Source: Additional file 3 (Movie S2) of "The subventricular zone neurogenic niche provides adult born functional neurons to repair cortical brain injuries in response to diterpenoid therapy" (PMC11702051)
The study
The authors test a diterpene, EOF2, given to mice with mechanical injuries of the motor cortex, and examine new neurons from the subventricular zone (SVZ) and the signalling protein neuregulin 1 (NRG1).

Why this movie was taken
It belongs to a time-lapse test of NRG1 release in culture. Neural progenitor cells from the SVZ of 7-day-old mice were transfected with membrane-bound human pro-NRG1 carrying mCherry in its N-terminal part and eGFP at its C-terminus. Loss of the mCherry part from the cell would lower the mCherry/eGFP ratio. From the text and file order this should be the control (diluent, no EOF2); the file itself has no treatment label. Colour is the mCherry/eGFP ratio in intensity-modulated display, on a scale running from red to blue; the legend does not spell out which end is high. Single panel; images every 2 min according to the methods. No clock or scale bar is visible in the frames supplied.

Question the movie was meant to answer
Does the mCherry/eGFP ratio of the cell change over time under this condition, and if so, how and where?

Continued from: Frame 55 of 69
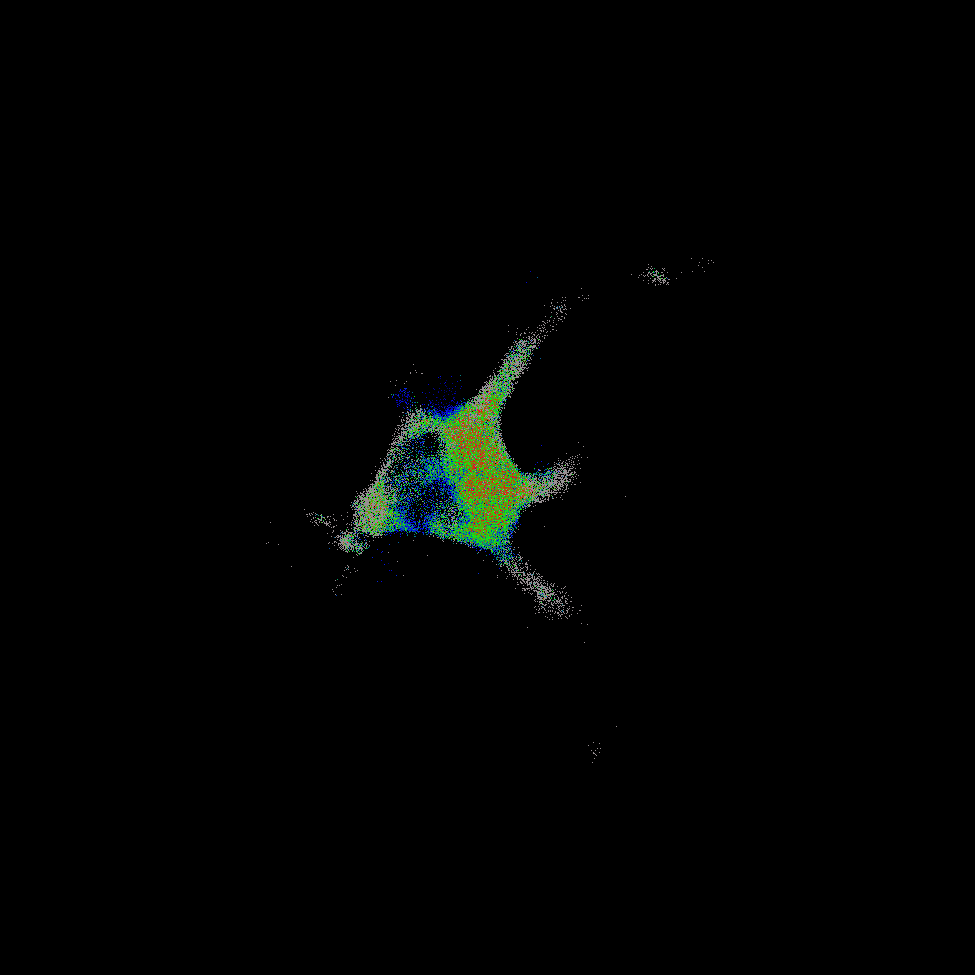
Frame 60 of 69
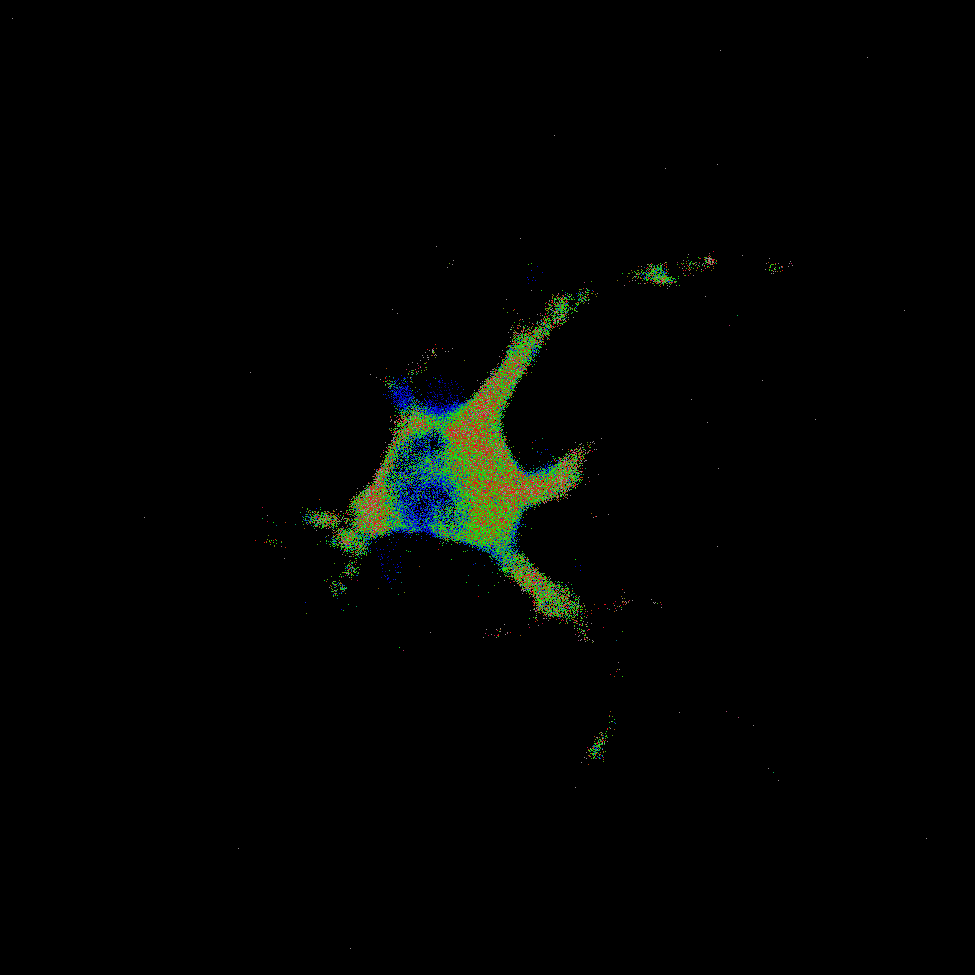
The cell shows no lasting loss of the mCherry part over these 10 minutes and keeps tagged pro-NRG1 to the far ends of its arbor. The processes fill in within 2 minutes, thin over the next 4 until the lower one is only scattered points, then fill again within 2, with distant patches back at their old sites. That rules out retraction.

The mapped peripheral ratio switches independently of signal: it is largely absent in two dense frames, present in both sparse ones, and present throughout the dense current frame. Every process and the opposite soma corner switch together, while the thick cytoplasm stays near mid-scale. Cleavage or fresh delivery would hardly act so synchronously and reversibly. The unmapped points pile up at one overflow value while those still mapped keep an intermediate ratio, so a small offset that drops one channel, probably eGFP, below its floor is likelier than a true ratio near the limit.

The nuclear side, upper-corner body and body below the soma fade and recover with the processes. A general detection change therefore explains this cycle better than the focus shift I favoured earlier. Slow basal shedding remains unresolved.

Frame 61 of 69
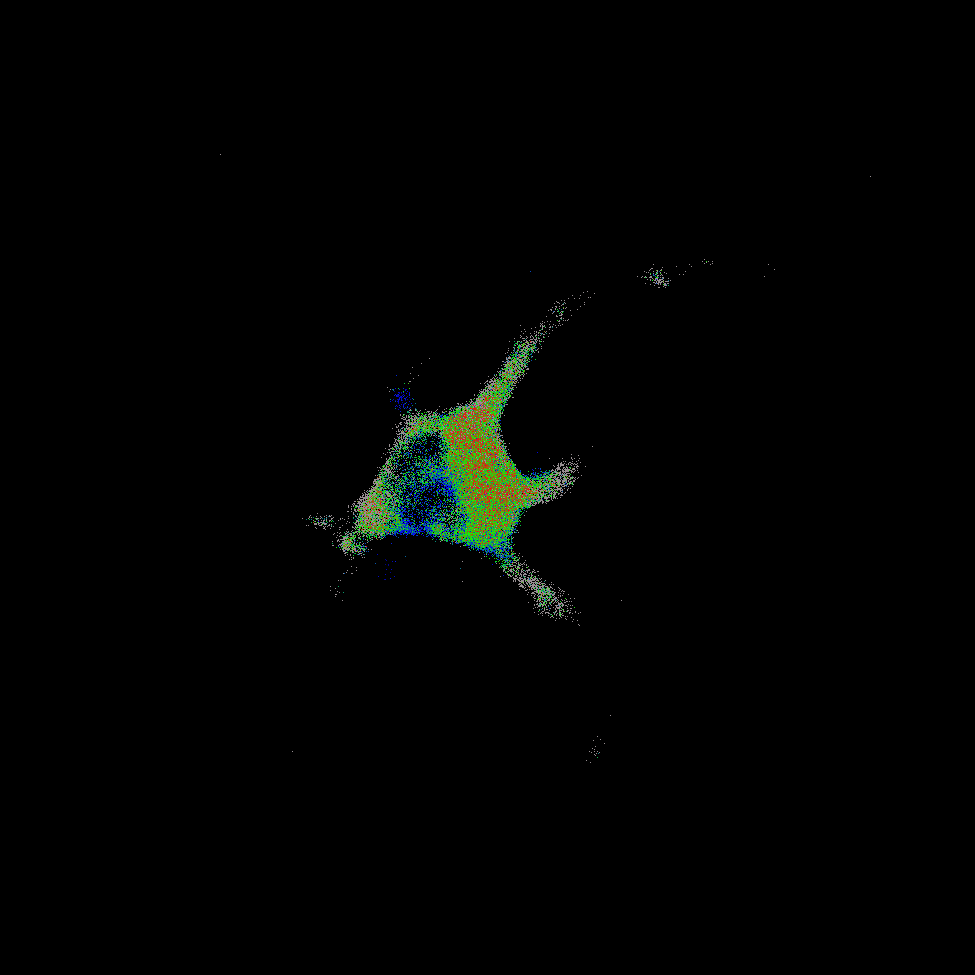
The cell shows no sign of NRG1 release over these 2 minutes: its thick cytoplasm, probably richest in pro-NRG1, keeps its mid-scale ratio and its many points at the end away from the nuclear side. The periphery loses both signal and mapped ratio. The far patches shrink to scattered points on their old paths, and shedding should spare the eGFP tail there, so retraction or release is not indicated.

The loss is graded this time. The lower process and the outer part of the short process go almost wholly unmapped, the soma corner beyond the nucleus only partly, and the upper process keeps a mapped core near its base. My claim that the periphery switches as one unit was therefore too strong; the ratio seems to fail first where tagged protein is probably sparse.

The nuclear side and upper-corner body also thin, which fits a general drop in detection, though a focus shift could contribute. The larger body above the soma disappears completely. It stayed visible a few frames ago when the cell's own signal was much sparser, so dimming does not explain this well; it has probably moved away independently, as a loose or adhering object could. Slow basal shedding remains unresolved.

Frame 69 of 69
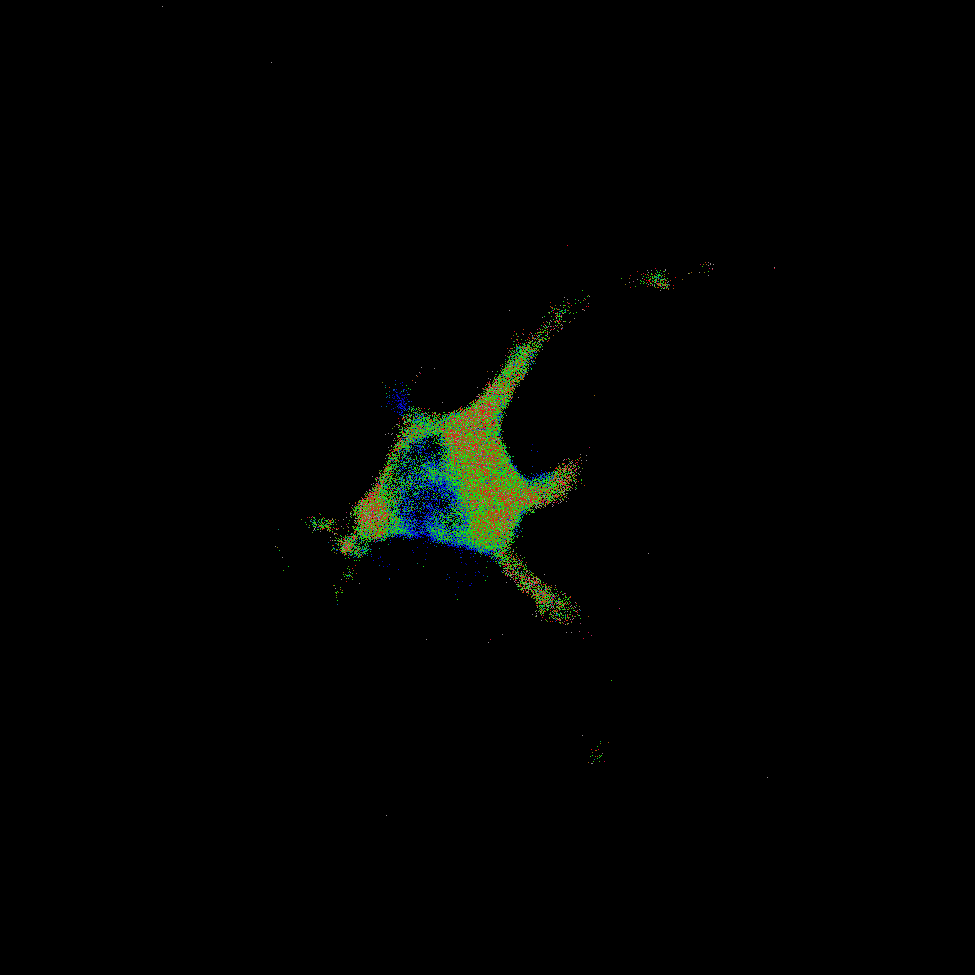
The cell ends with its arbor intact and no lasting release of the mCherry part visible. Within 2 minutes every process and the soma corner beyond the nucleus regain a mapped ratio, too fast for fresh pro-NRG1 to arrive from the soma. They keep it for about 10 minutes, lose most of it for a single frame near the end, and regain it 2 minutes later. This brief lapse comes while signal is dense, so scarce protein alone does not make the ratio fail; one channel dropping below its detection floor remains likelier. Signal still fluctuates, with the far patches shrinking at the end on their old paths.

The larger round body above the soma does not return even when the processes are dense, so its loss was real and it was probably a separate object.

The thick cytoplasm holds steady over these 16 minutes, but at a value about one and a half times that of the first frame, and the nuclear region has risen in nearly the same proportion. The contrast between them therefore lasts, while the whole cell's ratio has drifted toward the end away from the nuclear side. If that end is high, as the order of the display implies, net shedding is not what the cell shows. A uniform rise suggests a cell-wide cause such as unequal bleaching or mCherry maturation; basal shedding could be hidden beneath it.

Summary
In other cells, pro-NRG1 reaches the surface and is cut beside the membrane (PMC4929465). Shedding should remove the mCherry part and leave the eGFP tail, so a cell's ratio reflects the balance between cleavage, delivery and turnover. This progenitor, probably diluent-treated, kept its multipolar shape and far process segments for about 136 minutes, without lasting retraction. Cell and far patches shifted together by about 3% of the field width, more likely field drift than migration.

Beneath strong fluctuations, the displayed ratio drifted slowly one way. The thick cytoplasm moved from about a third to about half of the scale, 1.5-fold, mostly in the first 100 minutes, and frames of matched signal density show the same trend. The nuclear region, opposite soma corner and process bases rose in nearly the same proportion, so the nuclear contrast lasted.

The signal dropped abruptly around 44 and 60 minutes (frames 23 and 31), then recovered within 2 minutes, too fast for regrowth or resupply; focus or detection changes are likely. The processes also repeatedly lost and regained their mapped ratio, as late as frame 67. Those points sit at one overflow value with few approaching it, as when the eGFP denominator falls to its floor.

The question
The movie answers the question partly. The ratio does change, slowly and across the whole cell. The display forms one series from empty background, through the nuclear value, to the opposite end and overflow, so the drift is probably a rise in mCherry/eGFP. That is opposite to net release. This reading rests on the display order, because the legend does not state the direction.

In earlier HEK293T work, the ratio stayed constant with vehicle and fell progressively with EOF2 (PMC7176668). This cell has no net fall, which fits a control, but its rise is not expected from a constant baseline. The paper's other movie, of a different cell and also unlabelled, fluctuates without a comparable sustained rise. One cell per movie, without separate channels, cannot establish the effect of EOF2, and basal shedding could be hidden by the rise.

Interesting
1. The ratio rises by a similar proportion in cytoplasm, nuclear region and processes. A cell-wide cause such as faster eGFP bleaching, mCherry maturation or channel offset would do this more simply than local cleavage or delivery. I am sure of the displayed shift and unsure of its cause. Separate channel traces, a non-cleavable mutant and bleaching controls would separate these.

2. The probable nuclear region keeps about half the cytoplasmic ratio. The NRG1 intracellular tail can in some cases enter the nucleus after γ-secretase cleavage (PMC4929465), and eGFP tail there would give a low ratio. Background or out-of-focus signal could do the same, so confidence is low. Nuclear staining, confocal sections and γ-secretase inhibition would test it.

3. Rounded structures share the low, nuclear-side value. The spot in the short process shrinks to an edge rim by the end, and the larger body above the soma vanishes between frames 60 and 61 and does not return, although the cell's own signal recovers. In a related sensor, acidic compartments quench the green tag and leave only mCherry (PMC4929465), which would give a high ratio, so these are probably not such compartments. They could be vesicles, debris or adhering material. Membrane markers, z-stacks and untransfected controls would help.

